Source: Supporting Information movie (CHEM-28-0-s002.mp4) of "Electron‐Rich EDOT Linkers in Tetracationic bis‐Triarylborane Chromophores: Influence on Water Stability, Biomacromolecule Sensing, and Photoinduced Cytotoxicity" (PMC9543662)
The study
The authors make water-soluble, four-fold positively charged dyes with two triarylborane groups joined by a linker. They compare compound 3 (EDOT linker) with its parent 3' (thiophene linker) in solution, with DNA, RNA and protein, and in living human lung carcinoma cells (A549), in the dark and in light.

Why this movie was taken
It films live A549 cells treated with 3 or 3' on a confocal microscope while they are irradiated at 457 nm at maximum laser power (50 mW). Green is most likely the dye's own fluorescence; no other marker is named. The related figure shows bright field and fluorescence, with 3 on the left and 3' on the right; whether the movie keeps this layout is unsure. The opening card says t = 4 min, the paper says 3 min; frame interval not given. Scale bar 10 µm in the last frame. Text cards are not cell images.

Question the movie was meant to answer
Do the shape of the cells and the dye signal change or stay the same during irradiation, and do 3 and 3' differ?

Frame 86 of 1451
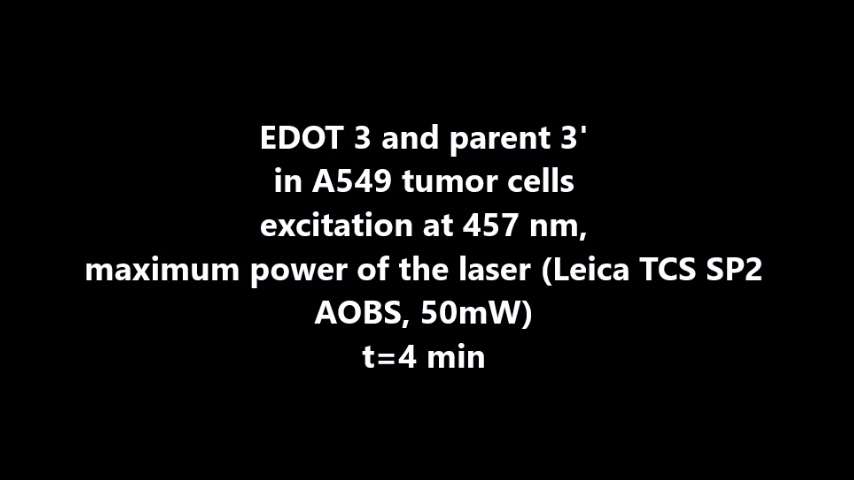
The system is the A549 cell, a flat, adherent human lung carcinoma line, loaded with one of two dyes that carry four positive charges. Such large, water-soluble cations should cross the plasma membrane poorly, so they probably enter by endocytosis. In A549 cells, related dyes with two or three charges overlapped best with the lysosome marker LAMP1, with some in early endosomes and Golgi (PMC8518794). Free in the cytosol, the dyes could also bind RNA, DNA or protein, which is why the authors test those partners in solution. No organelle marker is named, so dye location will have to be judged from its pattern alone.

The experiment uses strong 457 nm light as the stress. An excited dye can emit light, bleach, or pass energy to oxygen; a four-charged relative with a bithiophene linker made singlet oxygen with an efficiency of about 0.6 in acetonitrile (PMC8518794). That would oxidise nearby lipids and proteins, and a dye held in lysosomes could rupture them and spread into the cytosol. Badly damaged cells would probably bleb, swell or round up. Compounds 3 and 3' differ only in the linker, EDOT or thiophene, so any difference would point to its effect on uptake, photostability or phototoxicity. Intense blue light alone can also harm cells.

The cells' state is still unknown: this frame is a title card giving the irradiation as 4 min, with no cells or dye signal to serve as a baseline.

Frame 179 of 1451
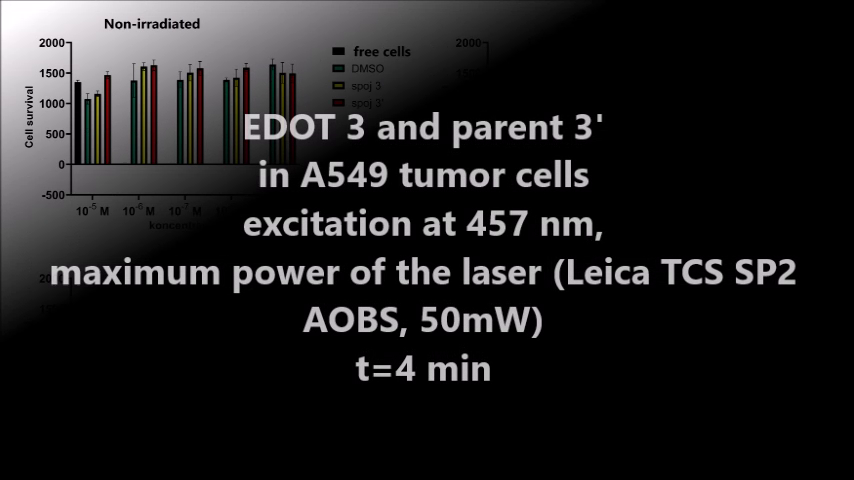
A549 cells kept in the dark appear to tolerate both dyes, judging from a survival chart that is fading in over the title card; no living cells have been shown yet. At 10⁻⁵ M, the highest dose labelled so far, survival with 3 is about 1150 and with 3' about 1460, against about 1350 for untreated cells. The slightly low value for 3 probably reflects the solvent, because DMSO alone gives about 1070. At the lower doses both dyes match or slightly exceed DMSO.

So either the dyes' binding to nucleic acids or protein does little harm inside cells, or too little dye reaches those targets; survival alone cannot separate these. It also says nothing about how much dye entered. The assay and its units are not stated. If irradiated cells later fail, dark toxicity would be an unlikely cause, leaving the excited dye or the blue light itself. Further panels are still too faint to read.

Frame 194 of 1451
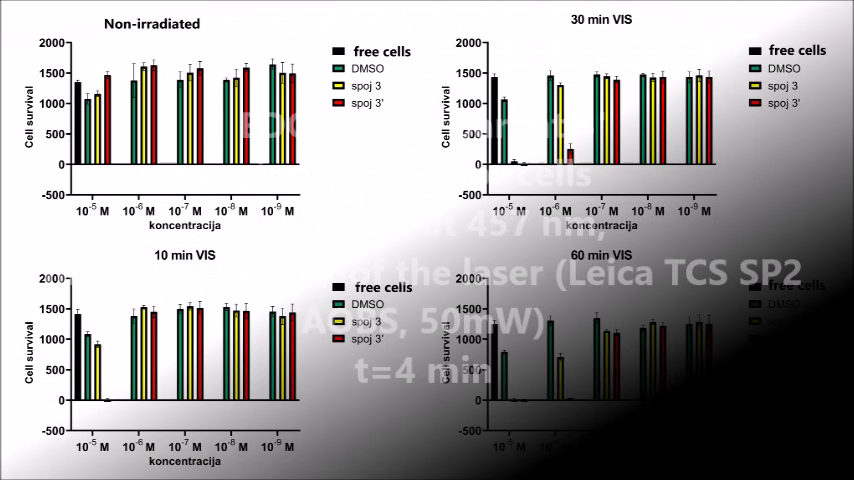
A549 cells that tolerate these dyes in the dark die once the dyes are lit, and 3' kills sooner and at lower doses than 3. At 10⁻⁵ M, 10 minutes of visible light takes survival with 3' to about zero, while 3 leaves about 900 against about 1080 for DMSO; by 30 minutes both are near zero. At 10⁻⁶ M and 30 minutes, 3' leaves about 250 and 3 about 1300. The still-fading 60-minute panel shows 3 falling to about 700 at that dose, with 3' near zero.

Untreated and DMSO cells largely survive, so this lamp light alone is not the killer; excited dye is, probably through reactive oxygen such as singlet oxygen. The thiophene dye may generate more of it, enter better or bleach more slowly; survival cannot separate these. The laser is a different, probably far more intense light, so its own damage remains possible. No living cells have appeared yet.

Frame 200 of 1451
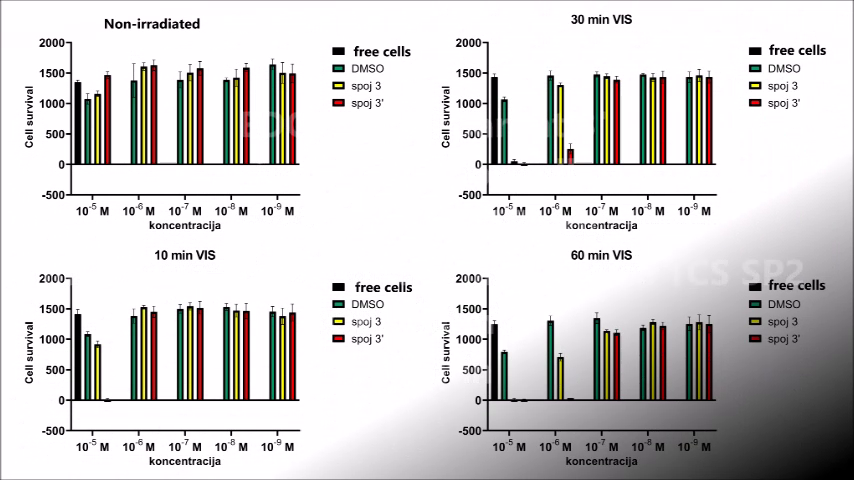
A549 cells still largely survive an hour of light when the dye is dilute, so killing needs both enough dye and enough light. In the now-readable 60-minute panel, cells at 10⁻⁷ M show at most a small loss, about 1140 with 3 and 1100 with 3' against 1350 for DMSO. At 10⁻⁸ and 10⁻⁹ M both dyes match DMSO. The steep fall with 3' between 10⁻⁷ and 10⁻⁶ M suggests a threshold, probably where oxidative damage outruns the cells' antioxidants and repair. Below it, too little dye may enter, or it may bleach before doing lethal harm.

The earlier statement that DMSO cells largely survive needs a limit: at the 10⁻⁵ M solvent level they fall to about 790 after 60 minutes, against 1250 for untreated cells, so solvent contributes some loss there. It cannot explain the near-zero survival with either dye. Living cells have still not been shown.

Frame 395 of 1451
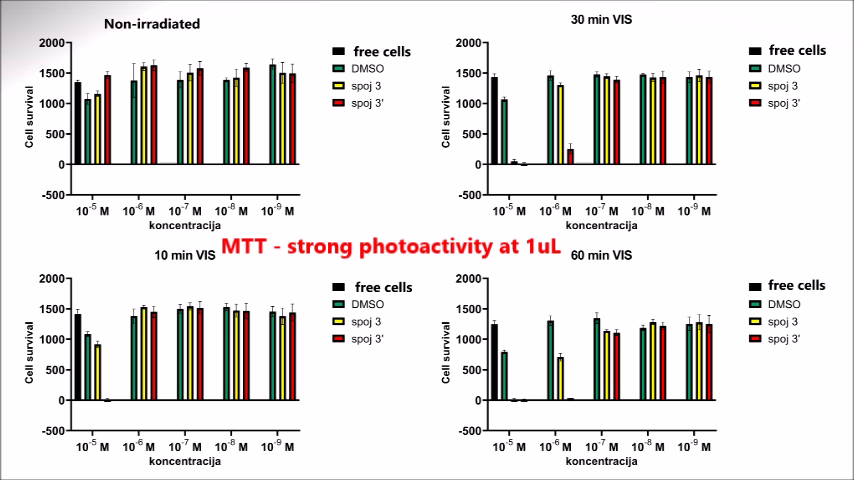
The bars turn out to report the cells' metabolism rather than death directly: the new caption names the assay as MTT. In this assay, living cells use NADH-dependent and related enzymes to reduce a tetrazolium salt to coloured formazan, so the signal reflects both cell number and metabolic activity. My earlier wording that cells "die" was therefore too strong. Near-zero values fit death, but the partial losses could be fewer cells or surviving cells with damaged metabolism.

The caption's "1uL" is probably meant as 1 µM, the 10⁻⁶ M dose. There, 10 minutes of light costs the cells nothing with either dye. By 30 minutes 3' has removed most of the activity, and only by 60 minutes has 3 removed about half. That fits oxidative damage accumulating with light until defences fail, sooner with 3'.

The data themselves have not changed, and no cells have been shown, so shape and dye location remain untested.

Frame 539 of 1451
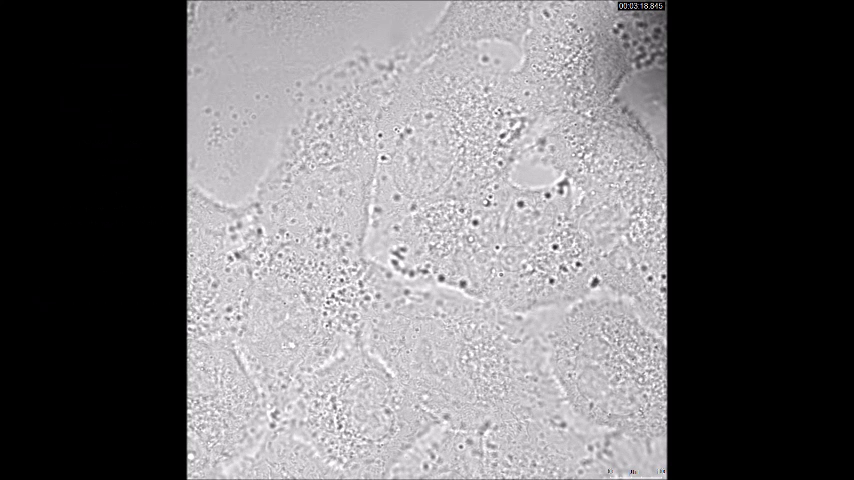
Untreated A549 cells keep their structure under irradiation, so blue light without dye does no visible damage over this interval. From about 0:34 to 3:18 on the clock, the cells stay flat and joined at their borders, nuclei remain outlined in several of them, and the gaps between cells persist. No cell blebs, swells or rounds up, which fits the caption "no change upon irradiation".

Inside, however, the cells are not still. Dark granules change position and grouping, notably along one border of the central cell, while the cell outlines hold. These are probably lipid droplets, lysosomes or the lamellar bodies known in A549 cells. Motor-driven transport, which needs ATP, would explain the movement, though simple diffusion may contribute.

This weakens my earlier concern that the laser alone is destructive, provided the treated cells receive the same exposure. Slower or purely metabolic damage would not show here.

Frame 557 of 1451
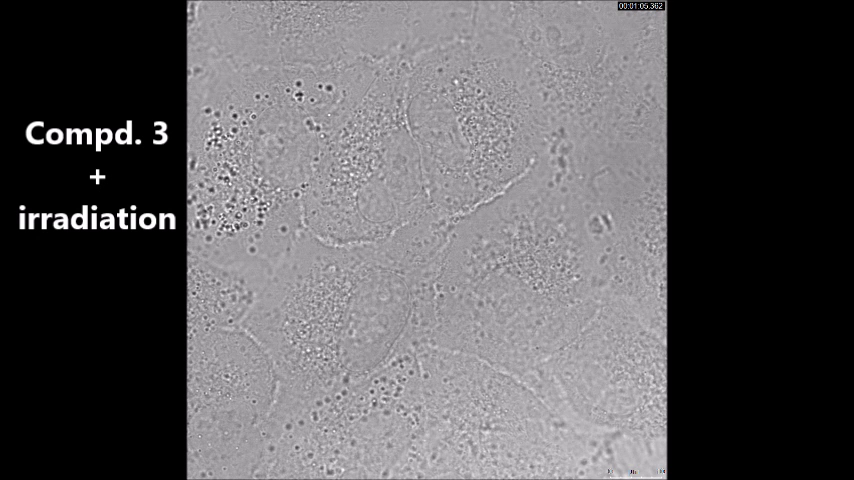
A549 cells treated with compound 3 start this clip looking intact: they lie flat and joined at their borders, several nuclei have smooth oval outlines, and no obvious blebbing, swelling or rounding is visible. These are different cells from the untreated ones, so differences between the two fields are not a response to light.

Small granules crowd beside the nuclei, and one cell is packed with larger dark ones. Endosomes and lysosomes typically gather there, so some may hold dye, but lipid droplets or lamellar bodies fit too. Untreated cells also had such granules, so they are not evidence of uptake, and this transmitted-light view shows no dye fluorescence.

The clock moves only from about 1:02 to 1:05, too short to judge a response. If it counts irradiation, these cells have already withstood about a minute without gross damage; if not, this is closer to a baseline. Later frames must show whether nuclei, borders and granules hold.

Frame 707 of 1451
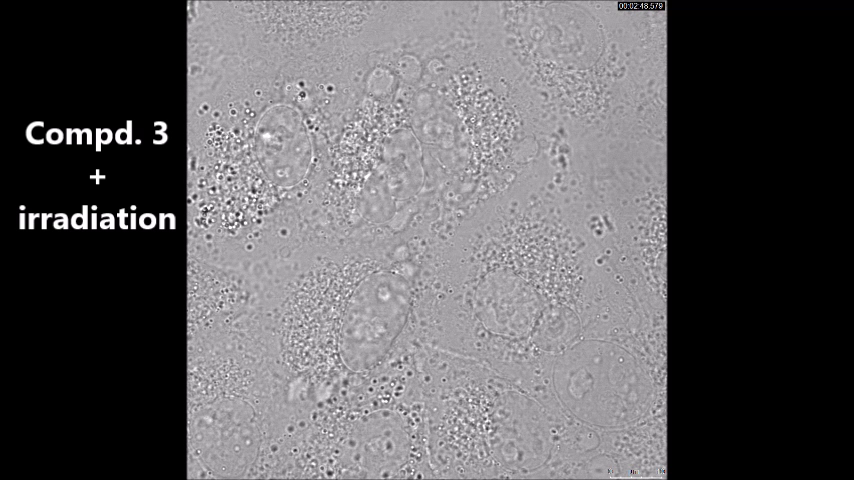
A549 cells loaded with compound 3 lose their surface organisation under irradiation, after a lag and then quickly. Until about 1:57 their borders hold and nuclear outlines only sharpen. A first small round bleb stands out at the edge of the upper-right cell by about 2:07, and by 2:18 clear blebs rise from the two adjoining upper cells. By 2:49 these are crowded with blebs, a few appear on the cell below, and most border ridges have faded. Lower-right cells show clearer nuclei but few or no blebs, so the response is uneven.

Untreated cells showed none of this by 3:18, so dye plus light is the likely cause, if exposures match. Reactive oxygen probably oxidises membrane lipids and proteins until ions and water leak in and membrane lifts off the actin cortex. Swelling, diluted cytosol could make nuclei and granules stand out, though a focus shift may contribute. Such speed favours direct, necrosis-like injury over classical apoptosis, but death is unproven.

The granules are also strikingly still. In untreated cells about one in six dark granules shifted by 0.4 µm or more within 7 s; here almost none do, already from about 1:10 and so before any bleb. Organelle transport may have stopped early, through lost ATP or a damaged cytoskeleton, but the dye itself or cooler cells could also do this, since no dye-treated, unlit field is shown.

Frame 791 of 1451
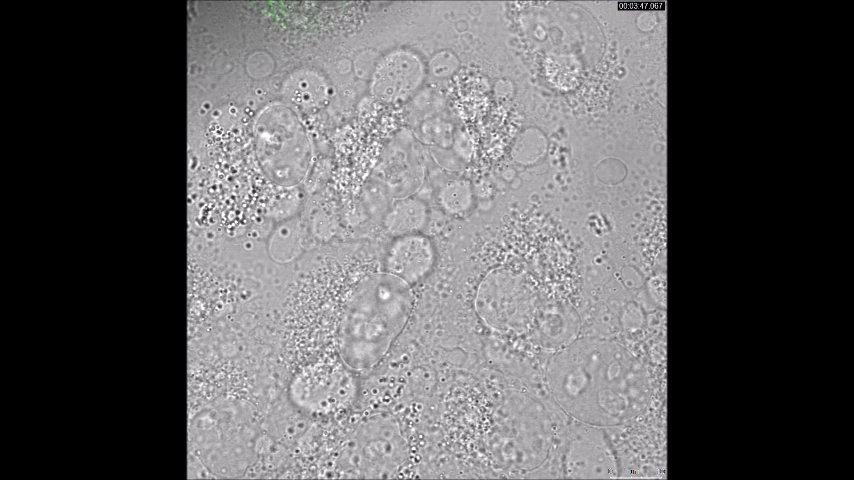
A549 cells loaded with compound 3 keep swelling outward, and the damage spreads to neighbours. Between 2:49 and 3:47 the blebs enlarge without visibly retracting. Two at the lower pole of the central cell merge into one, as do pairs at its upper pole and on the cell above, and new ones appear on the left and upper-right cells and between the lower-right cells, which were therefore mostly delayed rather than spared.

Healthy blebs stop expanding after about 10 to 30 s and retract over the next 1 to 2 minutes as actomyosin rebuilds beneath them (PMC4632591). Growth lasting most of a minute suggests failed cortical repair and continued water entry, probably through oxidised, leaky membrane, although this interval is too short to exclude a late retraction. Some blebs look clear and others granular, so organelles may be entering some of them. Granules in the upper cells gather into tighter clumps, possibly as the cytoskeleton collapses. Nuclei neither shrink nor fragment, which still favours oncotic, necrosis-like injury, though membrane rupture is unproven.

A granular dye-like signal appears at the top edge only as the clip seems to blend into another image, so it is not yet evidence of dye release.

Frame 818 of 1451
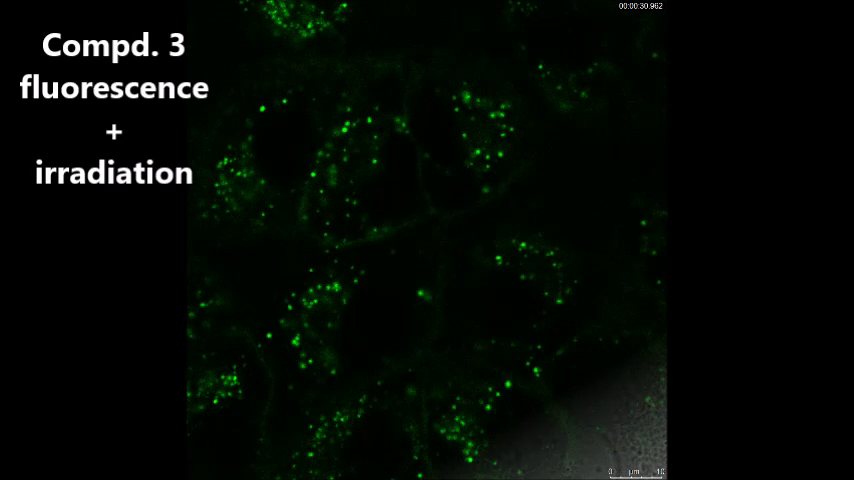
A549 cells hold compound 3 mainly in small vesicle-like spots around the nucleus, while the nuclei stay dark. These are the cells that later blebbed: the dark hollows match their nuclei and the spots lie in their granule-rich zones. The clock has gone back to about 0:31, so if both clips share one run, this is the state before blebbing, not its result.

The pattern fits endocytosis of a four-fold cation and trapping in endosomes or lysosomes, though no marker confirms that. Little free dye seems to reach nuclear DNA, although dim or quenched dye could be missed. Not every granule glows, so many are probably other organelles.

Faint lines also run along the cell borders, suggesting some dye at the plasma membrane. Reactive oxygen made there could injure the membrane directly, offering a route to blebbing without lysosomal rupture. Over the last several seconds the spots neither fade nor spread visibly, so there is no bleaching or leakage yet.

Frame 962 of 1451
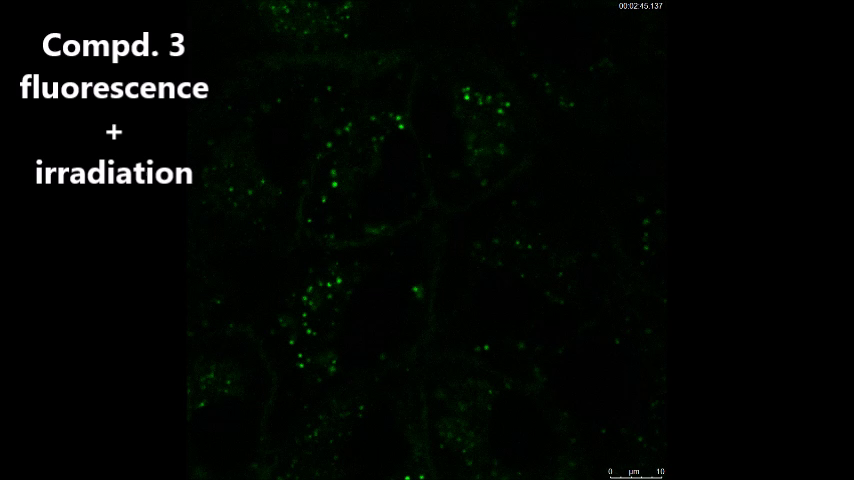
Compound 3 loses signal from the vesicle-like spots of A549 cells, slowly at first and more clearly after about 1:36. Followed spots typically keep over 90% of their 0:58 signal at 1:19 and about 90% at 1:36, then fall to roughly 55% by 2:17 and 35% by 2:45, when more than half no longer stand out. The left, right and lower cells lose most, while the central and upper-right cells keep some bright spots.

Photobleaching is the simplest cause; related dyes with fewer charges also bleached in lit A549 cells while the cells blebbed (PMC8518794). The haze around the spots never brightens, even in the lowest cells, where it is simply what remains as the sharp spots fade, so large-scale release into the cytosol is not seen. Haze and border dye do fade less than the spots, however. Some vesicles may leak, the dye may bleach more slowly in other surroundings, or swelling may carry vesicles out of focus, which could explain the unevenness. Nuclei stay dark, so there is no visible transfer of dye to DNA.

Border lines persist, and one near the top becomes clearer, so dye remains at the membrane, perhaps replenished from the medium. This clip and the transmitted-light one share clock stamps to the millisecond, so they are almost certainly one run. Fading then starts before the first bleb at about 2:07. This fits vesicle damage contributing to injury, but does not separate it from direct membrane oxidation.

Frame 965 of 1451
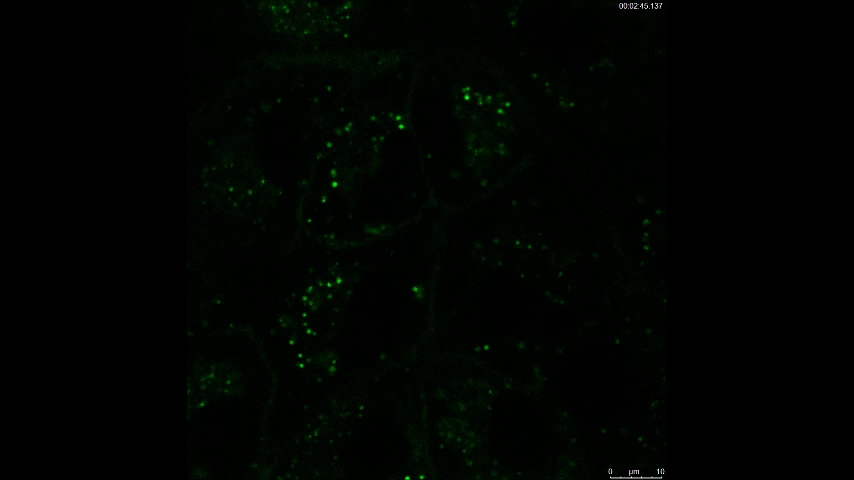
The A549 cells have not changed: the clock stays at 2:45, and only the caption has gone, so this is the same moment of damage with compound 3.

The faint signal does refine the picture. Although many vesicles have dropped out of view, others in the left, right and lower cells still hold weak dye. Such partial fading of intact vesicles fits bleaching better than wholesale rupture, although some leakage is still possible. A weak haze surrounds the spots in several cells, no brighter than before the fading; it could be leaked dye, out-of-focus vesicles or cell autofluorescence.

Dye also traces nearly continuous borders around the central and upper-right cells, supporting a membrane-bound pool. These cells are already blebbing by this clock time, yet no clear bleb outlines appear, probably because blebs rise above this optical plane or carry little dye. Nuclei remain dark, so there is no sign of dye flooding in to bind DNA.

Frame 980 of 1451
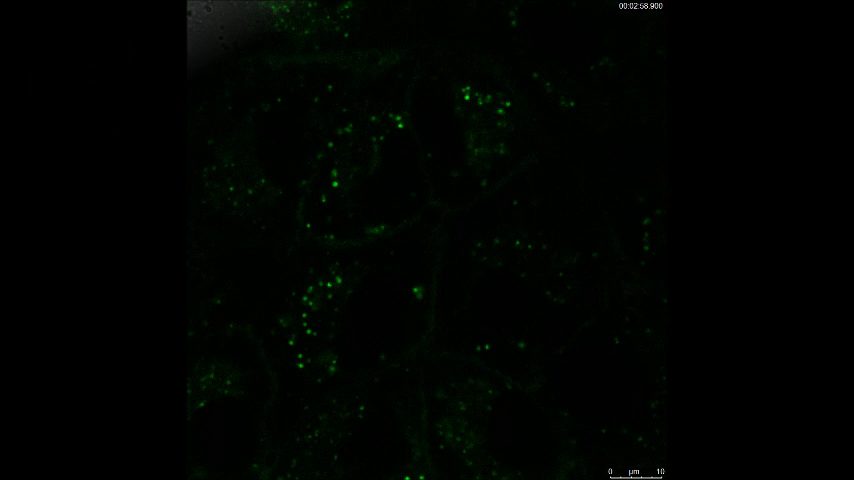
A549 cells with compound 3 go on losing dye from 2:45 to about 2:59 at roughly the earlier gradual pace. The same vesicle-like spots persist in the central, upper-right and lower cells, each typically about a seventh dimmer. No spot visibly bursts, so the damage shows no sudden wave of lysosomal rupture here, although slow leakage and bleaching clearly continue or could do so unseen.

The spots also barely move, but they were just as still at about 0:35, before the fading and the blebs. This is therefore not an arrest that develops with the late damage. Transport may have stalled very early, through ATP loss or a damaged cytoskeleton, yet many perinuclear lysosomes rest this long in healthy cells.

Dye still traces the borders and nuclei stay dark, so even after about three minutes any membrane damage has not let visible dye reach DNA. The pale corner is the next clip coming in, not a cell response.

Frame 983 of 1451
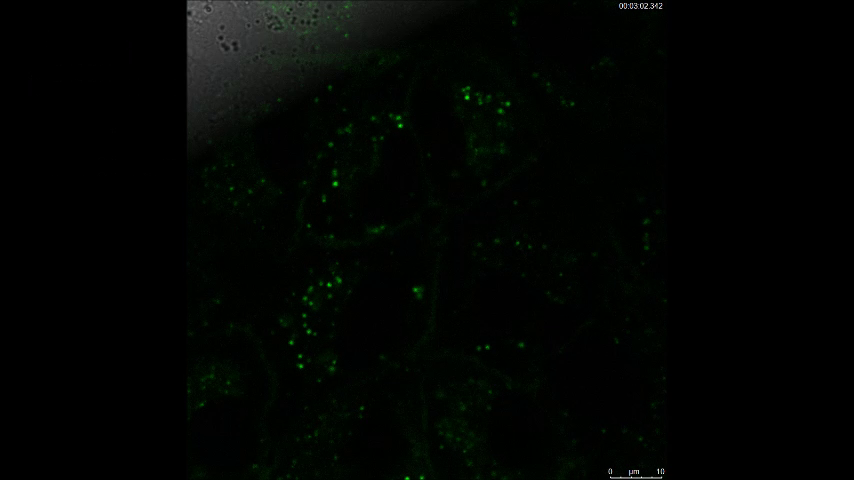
A549 cells with compound 3 do not visibly change between about 2:59 and 3:02. The same vesicle-like spots keep their positions and roughly their brightness in the left, central and lower cells, dye still faintly traces the borders, and nuclei stay dark.

Three more seconds without a spot bursting or spreading add a little weight to slow bleaching or leakage over sudden vesicle rupture. They are too short to show whether vesicle transport has stalled, since resting perinuclear lysosomes would look the same. The plasma membrane is already blebbing at this clock time while many dye-holding vesicles remain distinct, so cell-surface injury does not seem to require wholesale loss of these compartments.

The granular cells appearing at the upper left belong to the incoming transmitted-light clip, so their dark granules say nothing about this response.

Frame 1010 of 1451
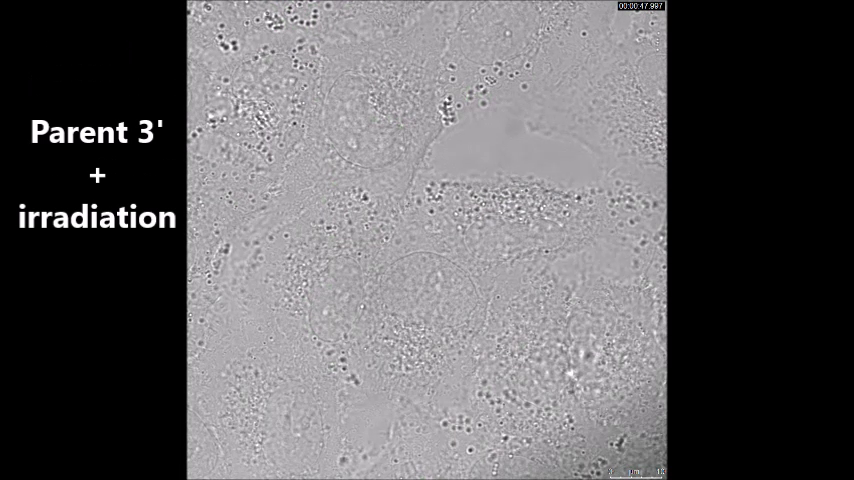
A549 cells treated with the parent dye 3' may already be responding by about 0:48, though none has clearly blebbed. From about 0:27, several nuclear outlines become sharper, including those of the central cell and the granule-rich cell below the gap, while nearby border ridges grow fainter. The cells stay spread and the gap persists.

Early swelling would explain both changes: water entering through oxidised membrane could dilute the cytosol and smooth the surface. A small focus shift could do the same, and the clip is still fading in, so this is tentative. If real, it comes earlier than with compound 3, whose borders held until about 1:57, matching the greater phototoxicity of 3' in the MTT assay.

Dark granules largely keep their groupings, and this view shows no dye. A coarse, bright-and-dark patch in the lower-right cell was present as soon as it could be seen, so it cannot be called light damage. With compound 3, dye spots still persisted at about 3:09.

